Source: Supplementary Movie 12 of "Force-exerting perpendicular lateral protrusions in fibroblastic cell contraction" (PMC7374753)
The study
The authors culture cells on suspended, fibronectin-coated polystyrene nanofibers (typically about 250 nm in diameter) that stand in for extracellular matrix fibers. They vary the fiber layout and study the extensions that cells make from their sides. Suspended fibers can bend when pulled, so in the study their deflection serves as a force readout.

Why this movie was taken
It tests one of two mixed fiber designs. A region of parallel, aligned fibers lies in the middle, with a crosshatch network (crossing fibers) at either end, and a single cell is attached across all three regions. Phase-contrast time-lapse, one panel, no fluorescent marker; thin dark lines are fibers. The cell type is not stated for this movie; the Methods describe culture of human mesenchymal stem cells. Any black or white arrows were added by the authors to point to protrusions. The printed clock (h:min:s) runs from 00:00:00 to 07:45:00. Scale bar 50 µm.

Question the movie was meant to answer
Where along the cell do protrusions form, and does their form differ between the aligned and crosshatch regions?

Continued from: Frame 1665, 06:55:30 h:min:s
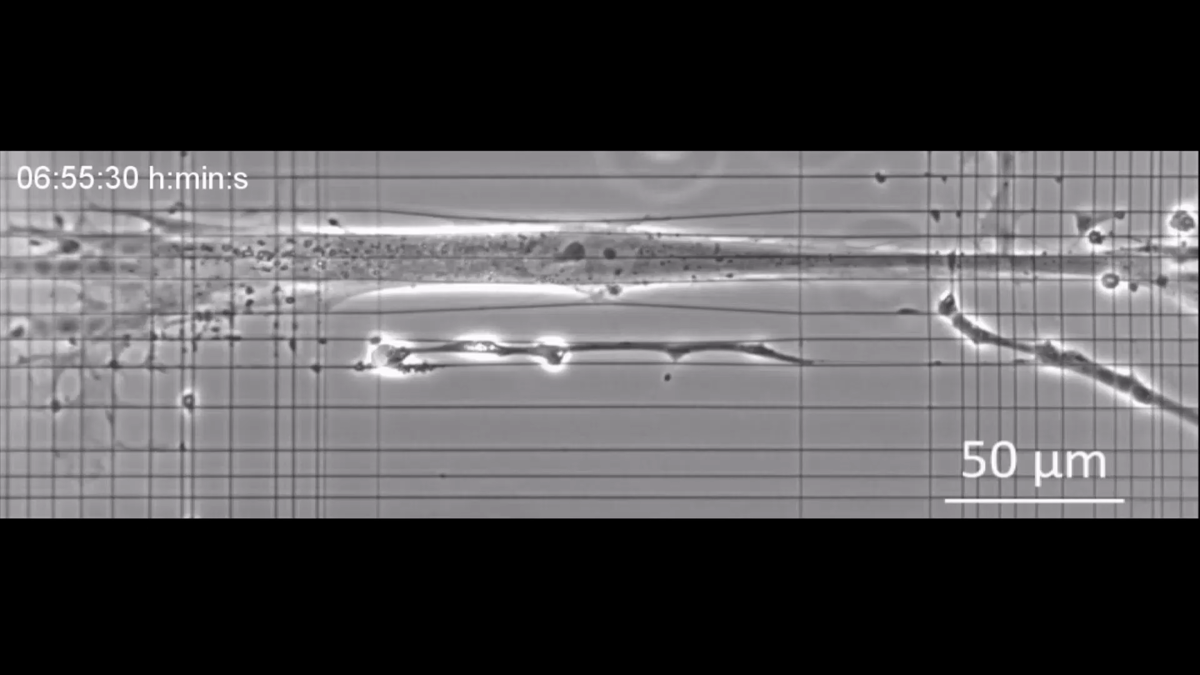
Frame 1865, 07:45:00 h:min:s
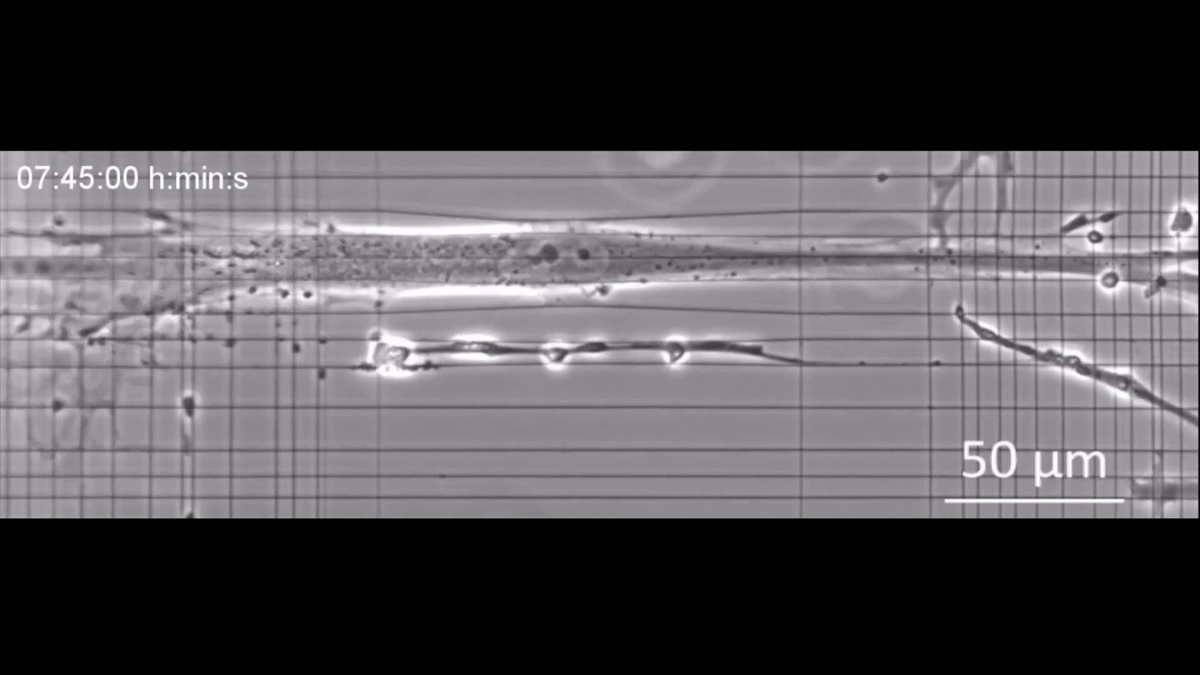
The main cell loses the strong anchor I described, then builds another nearby. Between about 416 and 421 min the aligned-zone fiber springs back almost straight, so that adhesion failed within about five minutes; the dark body beside it stays on the flank, confirming that it was not the anchor. Faint strands then cross the same gap near the nucleus (black arrow, 432 min) and fill into a pale web. The fiber bows again from about 434 min and reaches about 2 µm by 458 min, less than before: probably a fresh attachment pulled by actomyosin. The nucleoli shift another 7 µm left, so aligned-zone contacts turn over while the cell body keeps translocating and the upper fiber stays bowed.

At the left crosshatch, a broad sheet darkens into a slanted strand reaching farther left. Above the right crosshatch, an arched, loop-like protrusion of uncertain ownership spreads down crossing fibers. Contacts across one gap that bend a fiber, and multi-fiber arches in networks, remain the contrast.

The neighbor loses its thread to the main cell by 465 min; its tip draws back a few micrometers and thins. The severed cord stays attached, a spur rounding into a bead, perhaps as local adhesion weakens.

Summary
Cells on suspended fibers appear to pull between adhesions at their ends while their flanks test nearby fibers. The main cell stays taut and its upper fiber bowed by roughly 2–3 µm throughout, consistent with sustained actomyosin contraction, although it withdraws thin membrane from that fiber right of the nucleus by 71 min. In the aligned zone it sends strands across open gaps, and the next fiber reports their pull. Early contacts bend it 1–2 µm and let go (at about 30 and 79 min); weak ones follow (190–218 min). Later contacts fill into pale webs and pull harder: about 2.8 µm at 266–287 min, gone by 307; about 2.6 µm from 367 to 416, gone by 423; and about 2 µm by 458 min. The nucleoli move roughly 62 µm leftward over the whole movie, and the cell's right portion is narrow by the end.

In the crosshatch, webs, bridges and arches form along crossing fibers and collapse back into strands. Many belong to a neighboring process, whose bridge reaches across the main cell by 99 min and is gone by 132. That neighbor's cord beads, thins, and is probably severed by about 396 min.

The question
Answered for this one cell, with limits. Protrusions form in both regions but differ in form. In the aligned zone, the lower flank is often smooth (99, 141 min) and sparse protrusions span single gaps, begin as thin strands, and visibly bend the next fiber. In the crosshatch, sheets and arches follow existing crossing fibers and span several of them (79, 201, 357, 465 min). This fits the authors' caption, which reports force-exerting perpendicular protrusions only in the aligned region and protrusions along existing fibers in the crosshatch. Shape alone does not separate the two: aligned strands mature into curved-edged webs (261 min), and crosshatch sheets condense into strands (by 465 min). Bending is also an uneven readout, because crossing fibers brace one another and dark cell material hides them, so weak bending in the crosshatch cannot be judged. The clearest crosshatch structures come from the neighbor or have uncertain ownership, while the main cell's own are faint. With one main cell, layout cannot be separated from position, since the crosshatch lies at its ends.

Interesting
1. The pulling contacts follow the nucleus. In nearly every episode the fiber bends most within about 15 µm of the main nucleolus, as that moves 62 µm; the exception is a weak contact far to the left at about 30–50 min. Contractile or protrusive activity may be concentrated there, or the thicker body may simply sit closer to the fiber. Fairly sure of the association, unsure of cause. Test: label nuclei, actin and paxillin across many cells, and disrupt nucleus–cytoskeleton links.

2. The neighbor's cord beads (99–261 min), then persists as an adherent fragment (465 min). Beading could reflect membrane tension outcompeting a weakened cytoskeleton, and the break a failed tail retraction. Fairly sure of beading; severing is probable, as a tether could be invisible. Test: use membrane and actin labels, photobleach across the gap, and inhibit myosin.

3. The neighbor's bridge crosses the main cell at 99 min, then withdraws from about 106 min, leaving the main cell's body and upper fiber unchanged. This could be contact-triggered retraction or ordinary turnover. Low confidence. Test: label the cells differently and compare protrusion lifetimes with and without contact, including under Eph or cadherin blockade.

